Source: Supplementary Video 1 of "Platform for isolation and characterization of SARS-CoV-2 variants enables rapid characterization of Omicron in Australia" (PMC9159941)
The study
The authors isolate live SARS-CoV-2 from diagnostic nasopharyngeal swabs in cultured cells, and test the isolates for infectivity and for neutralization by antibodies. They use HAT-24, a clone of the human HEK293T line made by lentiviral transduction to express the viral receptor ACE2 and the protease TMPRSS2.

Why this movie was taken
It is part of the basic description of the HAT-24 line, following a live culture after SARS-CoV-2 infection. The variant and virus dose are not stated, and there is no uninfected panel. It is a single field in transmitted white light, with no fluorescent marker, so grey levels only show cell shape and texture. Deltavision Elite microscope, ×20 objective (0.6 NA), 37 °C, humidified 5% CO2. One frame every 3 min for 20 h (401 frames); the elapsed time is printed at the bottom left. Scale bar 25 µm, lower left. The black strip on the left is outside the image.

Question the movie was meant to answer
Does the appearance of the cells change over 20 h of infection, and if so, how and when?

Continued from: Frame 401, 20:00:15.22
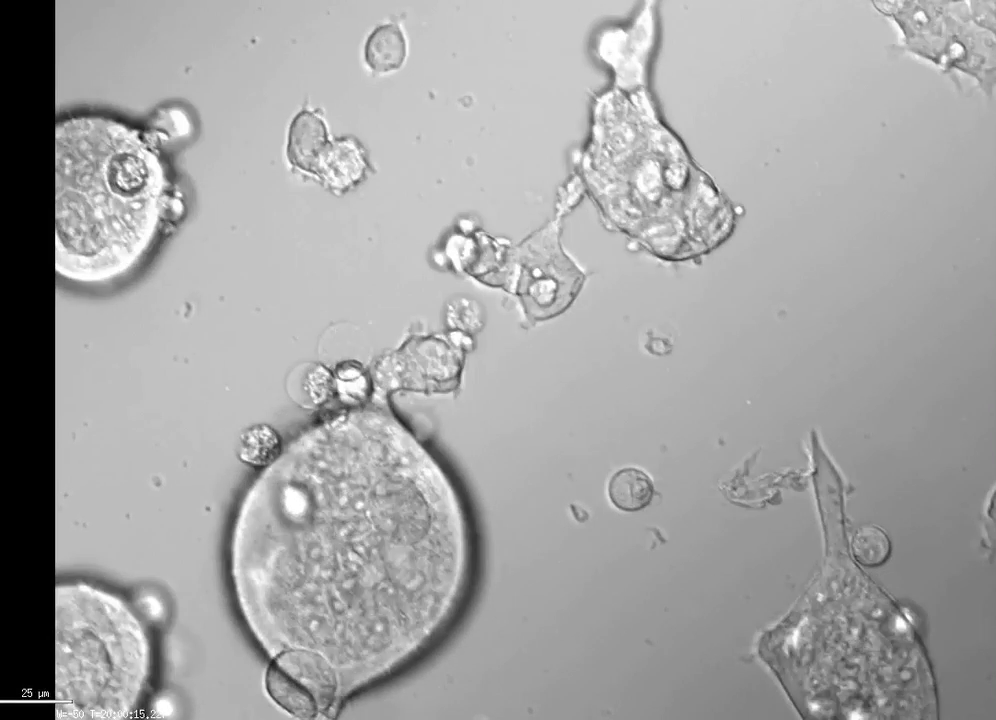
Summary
HAT-24 cells carry ACE2 and TMPRSS2, so an infected cell displaying spike can fuse with a touching neighbour. At 12 s they are mostly round and separate. Over the first 5 h they spread into a loose network of flat and spindle-shaped cells; borders that fade early reappear, so those contacts were mostly adhesion or overlap. Unusually large bodies appear by about 7 h, and between about 8 and 12 h granular sheets grow and merge, making syncytia convincing. This delay fits entry followed by spike synthesis. From about 14 h, syncytia alternate between merging and contracting. Actomyosin tension probably rounds them, stretches and breaks their links, and opens bare gaps: cells cover roughly 70–80% of the field for the first 12 h but only about 30% at the end. From about 17 h, successive mergers build one giant, whose last large internal border disappears by about 19:39. At 20 h a few giant bodies remain, visibly intact, with small cells around them, some ballooned or blebbing. Nuclei could not be counted, so fusion is inferred from borders and outlines.

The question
Yes, the cells change greatly: the movie shows how and when clearly, but answers only partly whether infection is the cause. At 04:54 the culture is a network of mostly single cells without a clear cytopathic effect. By 15:03 large granular bodies with few internal borders dominate, and two have just become one smooth oval at lower left; at about 18:15 a merger is caught with a faint border left, and at 20:00 a few rounded giants remain. The main effect is fusion followed by contraction, not lysis of large syncytia. Early spreading is probably recovery from seeding. Without an uninfected panel, viral marker or known dose, viral cause and precise onset after infection remain inferred.

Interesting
Fusion may proceed in steps. The sphere and giant shared smooth flanks by 19:24, but the rim between them vanished only around 19:36–19:39. Tight adhesion, a persistent septum or a small pore could delay mixing. I am moderately confident, since overlap can mimic a rim; membrane and two-colour cytoplasmic dyes would test it.

Small cells beside the giant balloon and leave ghosts (about 17:51–20:00), while large syncytia stay visibly intact. Elsewhere, spike-driven HeLa syncytia tended to rupture by pyroptosis from about 12 h of co-culture (PMC8384103), whereas U2OS syncytia disintegrated only by 48–72 h (PMC8104966), so survival here may depend on cell type or time. The ballooning is fairly certain, its mechanism is not; a membrane-impermeant dye, a viral reporter and death-pathway inhibitors, with uninfected controls, would help.

Some round cells keep a straight, plate-like bar for hours, one in the lower left from before 5 h to after 11 h, while others divide. Stalled mitosis is possible; infection could cause it, but so could imaging, since strong light prolongs mitosis in human cells (PMC10620154). A DNA dye and an uninfected, identically lit culture would test it.

Some cells touch syncytia or each other for long periods without visibly merging, including the isolated group. They may have low or lost ACE2, be dying, or lack spike at the contact. I am confident that contact does not always produce fusion, but unsure why; surface staining for ACE2, TMPRSS2 and spike after tracking would test it.

